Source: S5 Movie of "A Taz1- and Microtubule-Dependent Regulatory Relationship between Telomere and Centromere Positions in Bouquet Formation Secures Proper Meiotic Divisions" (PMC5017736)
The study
The authors work with Schizosaccharomyces pombe cells induced to enter meiosis by nitrogen starvation. They examine how the positions of telomeres and centromeres relative to the spindle pole body (SPB, the yeast equivalent of the centrosome) are related, and whether this matters for the meiotic divisions, using wild-type cells, mutants and drug treatment.

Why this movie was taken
It is the wild-type reference for movies of mutant zygotes. It shows a live diploid zygote kept at 25°C. Magenta: mCherry-tagged Atb2 (α-tubulin, microtubules) and mCherry-tagged Cut11 (a nuclear pore component, marking the nuclear periphery), both in the same colour. Green: GFP-tagged Sid4, an SPB component. Single panel; each frame is a deconvolved maximal projection of eight focal planes 0.4 µm apart, one every 5 min, 30 frames. No clock or scale bar is visible in the frames supplied.

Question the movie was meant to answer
How do the microtubules, SPBs and nuclear periphery behave over time during meiosis in a wild-type zygote?

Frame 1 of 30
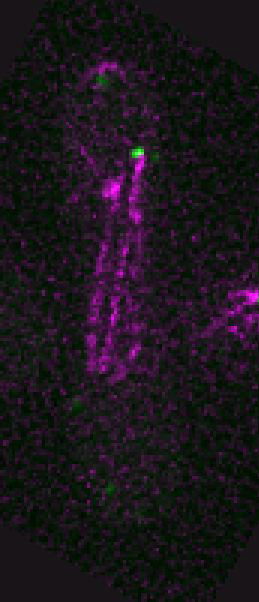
The cell is a zygote made by two fused, nitrogen-starved haploid fission yeast, and it most likely is in meiotic prophase, the "horsetail" stage. Its fused nucleus carries one SPB, marked by Sid4, probably docked on the outer face of the nuclear envelope: in mitotic fission yeast the SPB is inserted into the envelope only for division itself (PMC5981266), and that envelope otherwise stays in place. In this stage, earlier work shows, telomeres cluster at the SPB while centromeres leave it. Cytoplasmic dynein then pulls the SPB along astral microtubules, sweeping the nucleus back and forth and helping homologous chromosomes align and recombine. Afterwards the array dismantles, the SPB duplicates, and a spindle forms inside the nucleus for meiosis I, then two for meiosis II. The study asks whether telomere or centromere contact with the SPB matters for those divisions; this wild-type cell sets the normal standard.

Here a single strong Sid4 focus sits off-centre, toward one end of the zygote, and long fibres run from near it along the cell axis. One dominant SPB, with no short bright spindle bar, says division has not begun. Some of the lengthwise lines are probably the sides of a drawn-out nucleus, but Atb2 and Cut11 share a channel, so I can't separate envelope from microtubules. Whether the SPB is moving needs later frames.

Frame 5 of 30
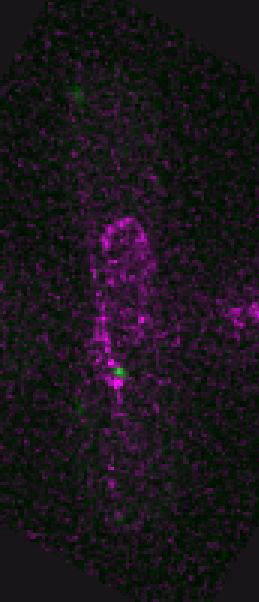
The zygote is in horsetail movement, which settles the question of whether the SPB moves. Over 20 minutes its single Sid4 focus crosses from one side of the cell's middle to the other, returns, and crosses again. The Cut11-marked nucleus travels with it: the SPB leads at a tapered tip while the rounded end trails, as now. Five minutes ago the SPB lay partway along the nucleus, with outline on both sides, probably caught in a reversal as it passed back over its own nucleus.

A thin, broken line, probably an astral microtubule, extends ahead of the SPB toward the cell end. In other work, cortex-anchored dynein pulls on such leading microtubules, and reversals follow when pulling shifts to the opposite side. Telomeres held at the SPB would drag the chromosomes along, aiding homologue pairing. Five-minute sampling is too coarse to give the oscillation's true period.

The SPB remains a single focus and no spindle has formed, so meiosis I has not begun.

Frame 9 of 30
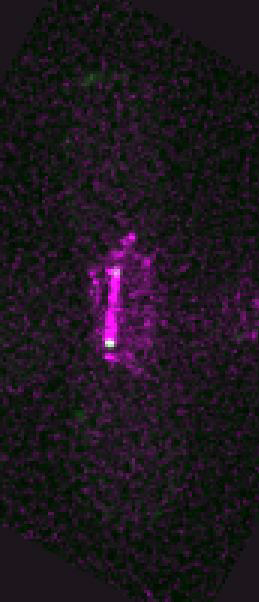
The zygote has left prophase and built its meiosis I spindle. The astral microtubule running past the nucleus was still strong 5 minutes into this interval, but by 10 minutes the array had faded and the SPB had nearly stopped close to the cell's middle. At that moment mCherry signal at the single Sid4 focus roughly doubled, above its level at any earlier time. This probably marks commitment to division: Cut11 gathering for SPB insertion into the envelope, the first spindle tubulin, or both. At 15 minutes two Sid4 foci sat close together with tubulin between them, and now they cap a straight, bright Atb2 bar. Duplicated SPBs have thus separated; duplication itself may have happened earlier, unresolved.

The spindle lies within a shorter, still visible Cut11 outline, as expected of closed division. In other work, the kinesin-5 Cut7 drives poles apart by sliding antiparallel microtubules, while the telomere cluster leaves the SPB and kinetochores are captured; chromosomes are unlabelled here. The nucleus is undivided, so this is probably prometaphase or metaphase I. Its pointed end, already present before the poles parted, has an uncertain cause. The fainter Sid4 at one pole may reflect focus or overlap with tubulin.

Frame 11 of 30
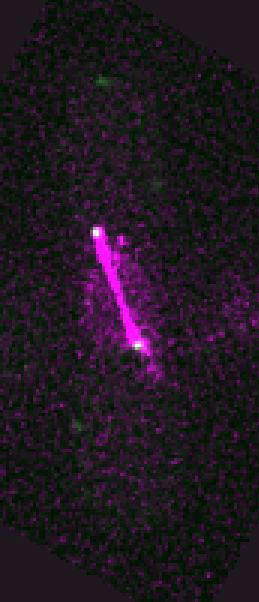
The meiosis I spindle is lengthening and pushing its two SPBs apart inside a nucleus that has not divided. The Sid4-capped Atb2 bar grows by about half in the first 5 minutes but only by roughly a tenth in the next 5. That slowing fits the zygote approaching a metaphase I plateau, where outward sliding by kinesin-5 is opposed by inward forces, including tension on bivalents. Early anaphase remains possible because chromosomes are unlabelled, and tilt out of plane could alter the apparent length.

The bar now spans most of the faint single Cut11 outline and has turned oblique to the cell axis, so the spindle can pivot with its nucleus. It is thicker toward both poles than at its middle, probably because shorter microtubules, some kinetochore-bound, add to the pole-to-pole ones. Atb2/Cut11 signal beyond one SPB could be an astral microtubule or envelope. Both poles now carry clear Sid4, so the earlier imbalance was not lasting.

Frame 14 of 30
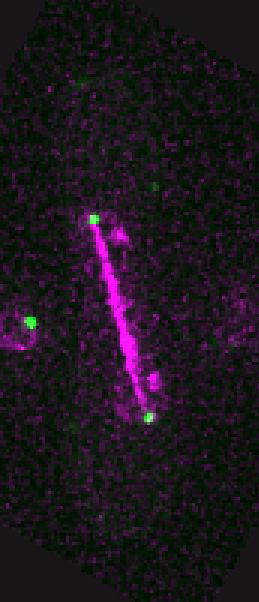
The zygote has entered anaphase I, and its spindle is now driving the two SPBs toward opposite cell ends. The spindle grew only about 7% and then 13% in the first two 5-minute steps, then about 40% in the last. This makes early anaphase at frame 11 less likely and a metaphase plateau more likely. Anaphase probably began around frame 13, when cohesin cleavage along chromosome arms would free homologues; chromosomes are unlabelled.

The bar's tubulin has also redistributed: the thick ends near the poles have thinned, leaving the middle thicker. Kinetochore microtubules have probably shortened while antiparallel microtubules overlap and slide at the midzone. Cut11 signal is now clearest beside each pole and faint between, suggesting the closed nucleus is being drawn into two lobes, though separation isn't resolved.

The round nucleus with one Sid4 focus that enters beside the spindle probably belongs to a neighbouring cell, perhaps in horsetail movement.

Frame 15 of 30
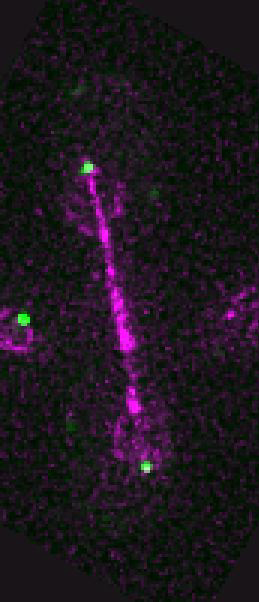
The zygote is in anaphase B of meiosis I, with its elongating spindle carrying the two halves of the nucleus apart. The distance between the Sid4-marked SPBs grows by nearly half in 5 minutes, the largest absolute gain so far, and both poles move outward about equally. Symmetric movement fits antiparallel microtubules sliding apart at the midzone. In mitotic fission yeast, kinesin-6 Klp9 drives much of this sliding while Ase1 bundles the overlap.

Cut11 now outlines a lobe behind each SPB, strengthening the earlier case for two daughter nuclei. A thin envelope bridge may still join them, as in closed mitosis.

The spindle has thinned, probably because fewer microtubules span each stretch. One half is faint between the midzone and a bright Atb2 segment at its lobe's inner edge, and within that lobe. Sparse microtubules or local disassembly could explain this; continued outward pole movement gives no sign of spindle collapse.

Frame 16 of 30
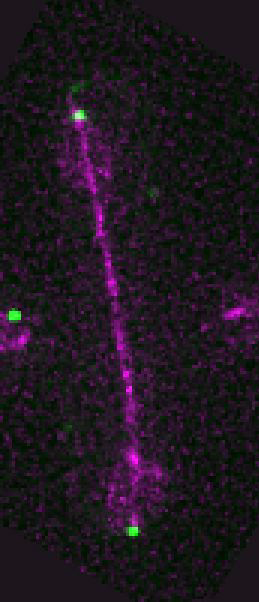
The zygote continues anaphase B at its fastest pace so far, with its spindle pushing the two SPBs close to opposite ends of the cell. The Sid4-to-Sid4 distance grows by just under 40% in 5 minutes, a somewhat larger absolute gain than in the previous step. Both poles move outward, so sliding at the midzone still explains the motion better than one pole being pulled alone.

Atb2 now forms a thinner, dimmer and more even line, and the thick middle has gone. Probably the overlap has narrowed as microtubules slid apart, with plus-end growth helping to span the new length; bleaching could add to the dimming. The formerly sparse half is continuous again, so local disassembly now looks unlikely.

Each Cut11 lobe trails inward from its SPB. The bright spot where the spindle enters one lobe has travelled outward with it, at roughly constant distance from the pole, so it may mark gathered envelope at the nuclear neck as well as tubulin. A connecting envelope bridge remains unresolved.

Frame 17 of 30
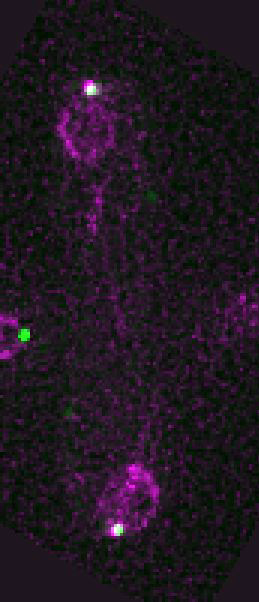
The zygote has finished meiosis I: its spindle has come apart within 5 minutes, leaving two separate nuclei. The Sid4-to-Sid4 distance has grown only about 5%, so elongation is essentially over. The continuous Atb2 line is gone except for faint fragments between the nuclei, either spindle remnants or new cytoplasmic microtubules. In mitotic fission yeast, loss of nuclear pores and envelope in the bridge exposes the midzone and triggers spindle disassembly (PMC11148042); something similar probably happened here.

Each Cut11 lobe has become a rounded ring, probably because the envelope relaxes and reseals once the spindle stops stretching it. The bright spot on one nucleus's inner edge has outlasted the spindle, so it may be envelope gathered at the former neck, though a tubulin stub isn't excluded.

Both SPBs remain on the outward sides of their nuclei, and mCherry signal at each has risen as the spindle broke down, about threefold at the pole that was weaker. In mitosis Cut11 sits at the SPB only from prophase to mid-anaphase (PMC5981266), so a rise this late would depart from that pattern if it is Cut11. Short microtubules growing from the SPB are as likely. Each nucleus still has one resolved Sid4 focus and no spindle, so meiosis II has not visibly begun.

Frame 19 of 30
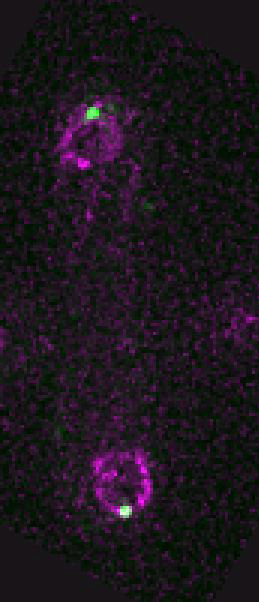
The zygote is in the brief interval between meiotic divisions, and with no spindle holding them apart its two nuclei have relaxed. The Sid4-marked SPBs move back toward each other, their separation falling about 6% and then 3% in successive 5-minute steps. Release from spindle pushing could explain this; in mitotic fission yeast, daughter nuclei also move together suddenly when the spindle disassembles (PMC11148042). Cytoplasmic microtubules might nudge the nuclei as well. Each SPB now sits closer to the Cut11 outline.

The bright spot on one nucleus's inner edge has dispersed while its outline became a rounder, more even ring. Gathered envelope smoothing out or a tubulin stub disassembling would both look like this, and the other nucleus now shows a similar inner-edge patch that it lacked 5 minutes ago, so such patches need not be neck remnants. The strong mCherry signal at both SPBs persists for 5 minutes, then largely disappears at one and weakens at the other. Either Cut11 is leaving the SPB or short microtubules are disassembling.

Faint lines near one nucleus may be cytoplasmic microtubules. Known meiotic biology has no S phase here, and residual CDK activity, protected by Mes1, permits meiosis II. SPB duplication isn't resolved, and no new spindle is visible.

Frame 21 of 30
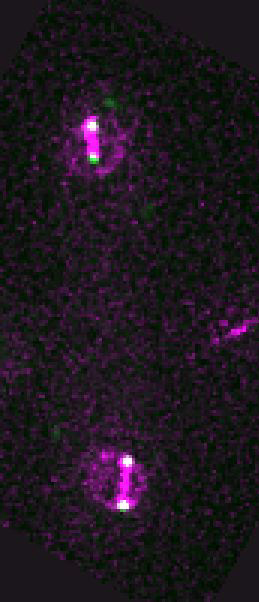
The zygote has entered meiosis II, building a separate bipolar spindle in each of its two nuclei. Five minutes into the interval each Sid4 focus strongly overlaps mCherry signal again, and in one nucleus the focus is elongated with signal extending inward. This probably shows SPBs beginning to part, with short new microtubules, Cut11 recruited for SPB insertion into the envelope, or both. Five minutes later each nucleus has a bright Atb2 bar capped by two Sid4 foci, so both SPBs have duplicated and separated, on nearly the same schedule. A shared cytoplasm and CDK activity probably keep them in step.

In each nucleus one pole stays on the outward side while the other now lies inward. One spindle is about 35–40% longer, from slightly earlier assembly or different tilt. Both lie within undivided Cut11 outlines, consistent with prometaphase or metaphase II. Sister centromeres, known to be held by shugoshin-protected cohesin, would now attach to opposite poles, though chromosomes are unlabelled.

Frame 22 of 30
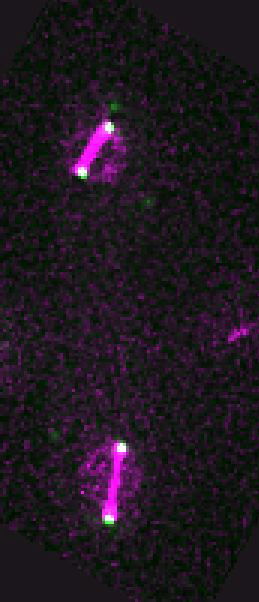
The zygote is lengthening both meiosis II spindles together. Each Sid4-to-Sid4 distance grows by about 60% in 5 minutes, so the longer spindle keeps its lead of just under 40%. This parallel growth fits shared cell-cycle control and resembles the rapid early extension before the meiosis I plateau, probably Cut7 sliding antiparallel microtubules.

Atb2 now forms stronger, more continuous bars, suggesting that more microtubules have been bundled into each spindle. The shorter one has pivoted about 30° and sits toward one side of its nucleus, so its poles can shift with or along the envelope.

The longer spindle now exceeds its nucleus's earlier diameter, and its poles press at the edges of a faint Cut11 outline, probably stretching it. Neither nucleus shows two lobes. Late prometaphase or metaphase II is therefore likeliest, but the longer spindle could be starting anaphase II; unlabelled chromosomes leave sister separation undetermined.

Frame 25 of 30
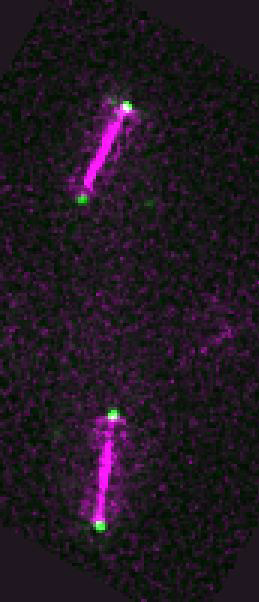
The zygote has entered anaphase II in both nuclei at nearly the same time, probably as APC/C-activated separase cleaves the remaining centromeric cohesin and frees sister chromatids, which are unlabelled. For 10 minutes the longer spindle held its length within a few percent, so frame 22 was not its anaphase onset. The shorter grew or tilted toward the image plane, gaining about 12–15% per step. Then both Sid4-to-Sid4 distances jumped by about 50% in 5 minutes, leaving the spindles within a tenth of each other.

Atb2 has thinned toward the poles, especially at one inner pole, as in anaphase I, fitting shortened kinetochore microtubules and a retained sliding midzone. Cut11 signal gathers near the SPBs, suggesting the envelopes are elongating; separate daughter lobes aren't resolved.

In the last step the inner SPBs move over twice as far as the outer ones, toward the zygote's middle. The cell ends probably obstruct the outer poles, so midzone sliding shifts each spindle inward.

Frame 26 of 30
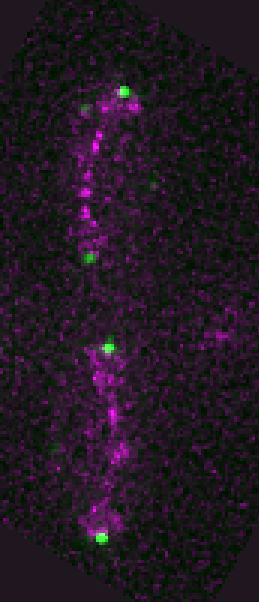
The zygote is in late anaphase II, and both spindles have driven their SPBs far apart while thinning sharply. Each Sid4-to-Sid4 distance grows by about 65–70% in 5 minutes, still nearly in step. The inner poles move about four to six times as far as the outer ones, more than halving the gap between the two spindles, which strengthens the case that the cell ends block outward travel.

Atb2 has gone from solid bars to weak, beaded, bowed lines. Few microtubules probably remain along each spindle, and resistance at the poles may buckle them. Alternatively, disassembly has begun; in meiosis I the spindle was still continuous at its fastest stage, when it was more than twice this length. One known difference is that in anaphase II, unlike anaphase I, nuclear and cytoplasmic proteins mix while envelope and pores remain, a "virtual" envelope breakdown (PMC4735346). That might change conditions for the spindle, but nothing here reports nuclear permeability.

Cut11 now spreads behind both outer SPBs and, less clearly, one inner SPB, suggesting that each nucleus is dividing into two lobes, though four separate nuclei aren't resolved. In other work, forespore membranes, unlabelled here, grow from the SPBs around these lobes to make spores.

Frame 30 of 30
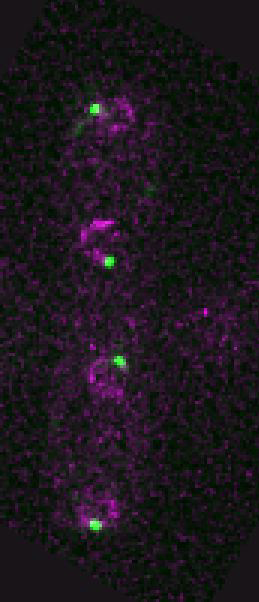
The zygote has completed meiosis II and now holds four separate nuclei in a row, each with one Sid4-marked SPB. Both spindles break down within 5 minutes, leaving fragments between sister nuclei that fade over the next 5–10. In one pair the remnant is a rounded patch almost as wide as a daughter nucleus; it may be leftover envelope from the nuclear bridge as well as tubulin, since Cut11 and Atb2 look alike. Elongation has also stopped, so the beaded lines at frame 26 now look more like the start of disassembly than buckling alone.

Cut11 resolves into four small, mostly rounded outlines, as expected once envelopes reseal and relax. The bright arc on one inner nucleus, opposite its SPB, stands out only in the last frame, too late to be read as a lasting mark of the former neck. Without spindles, sister SPBs drift about 10–13% closer, much as after meiosis I. Some also shift sideways relative to their nuclei, most clearly the SPB nearest one cell end.

No new spindle appears in 20 minutes, consistent with meiotic exit; in other work, APC/C-Mfr1 removes the remaining cyclin. Spore formation probably follows, though forespore membranes are unlabelled. The wild-type standard is two bipolar divisions, the second synchronous, yielding four nuclei.

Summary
A fission yeast zygote uses SPB-organised microtubules first to move its nucleus, then to divide it twice inside envelopes with no visible wholesale breakdown. From 0 to about 25 min, the single SPB led the nucleus back and forth in horsetail movement; in other work, dynein drives this and helps homologues pair. By 30 min the array had faded and mCherry signal at the SPB had risen. Two SPBs were resolved at 35 min, and a meiosis I spindle at 40 min. Its elongation slowed, then accelerated at about 60–65 min, consistent with a metaphase plateau and anaphase onset. It reached nearly the cell's length by 75 min and disassembled by 80 min, leaving two nuclei. The SPBs drifted slightly inward, and by 100 min each nucleus had its own spindle. Both spindles entered anaphase II at about 120 min, weakened at 125 min and broke down by 130 min. At 145 min, four nuclei each had one SPB. Chromosomes and spore membranes were unlabelled.

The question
In this wild-type zygote, microtubules pass from an astral array to one bipolar spindle, then to two nearly synchronous spindles. SPB number goes from one to two to four, with SPBs capping every spindle. The movie answers this clearly for one cell: frames 1–5 show horsetail movement, 8–16 meiosis I, 17–19 the interval, 20–26 meiosis II, and 30 the four nuclei. The nuclear periphery is answered only partly. Cut11 shows undivided outlines, lobes and separate nuclei, but it is faint, shares a channel with Atb2, and cannot show when bridges break or whether the envelope opens locally. Nor can it show the mixing of nuclear and cytoplasmic proteins known to occur in anaphase II with envelope and pores in place (PMC4735346). The movie cannot test telomere or centromere contact, or accurate segregation.

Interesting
1. In anaphase II, the inner SPBs moved much farther than the outer ones (frames 24–26). The cell ends may block outer poles, making cell geometry redirect spindle sliding. The asymmetry is clear here; the cause is a moderate-confidence guess. Compare zygotes of different lengths, or laser-cut one spindle.

2. mCherry signal at both SPBs rose as the meiosis I spindle broke down (frames 16–17), fell by frame 19, rose again at frame 20 before meiosis II, and was mostly low after meiosis II. In mitosis Cut11 sits at the SPB only until mid-anaphase (PMC5981266), so a rise this late would be unusual for Cut11 and may instead be short microtubules. In the paper's bqt1Δ zygote with Taz1Δmyb-Sad1, SPBs lying apart from the nucleus also keep strong mCherry, so the signal need not mean SPB insertion. Confidence is low. Tag Cut11 and Atb2 in different colours.

3. Bright patches appeared briefly on nuclear edges after spindles had gone: one outlasted the meiosis I spindle (frame 17) and faded by frame 19, when the other nucleus gained one, and an arc appeared at frame 30. Only the first was already present where the spindle entered the nucleus, so it alone may be envelope gathered at the former neck. Confidence is low. A rounded remnant between one pair of sister nuclei (frames 27–28) could be leftover bridge envelope. Image Cut11 with a membrane marker and the ESCRT factor Cmp7 at shorter intervals.

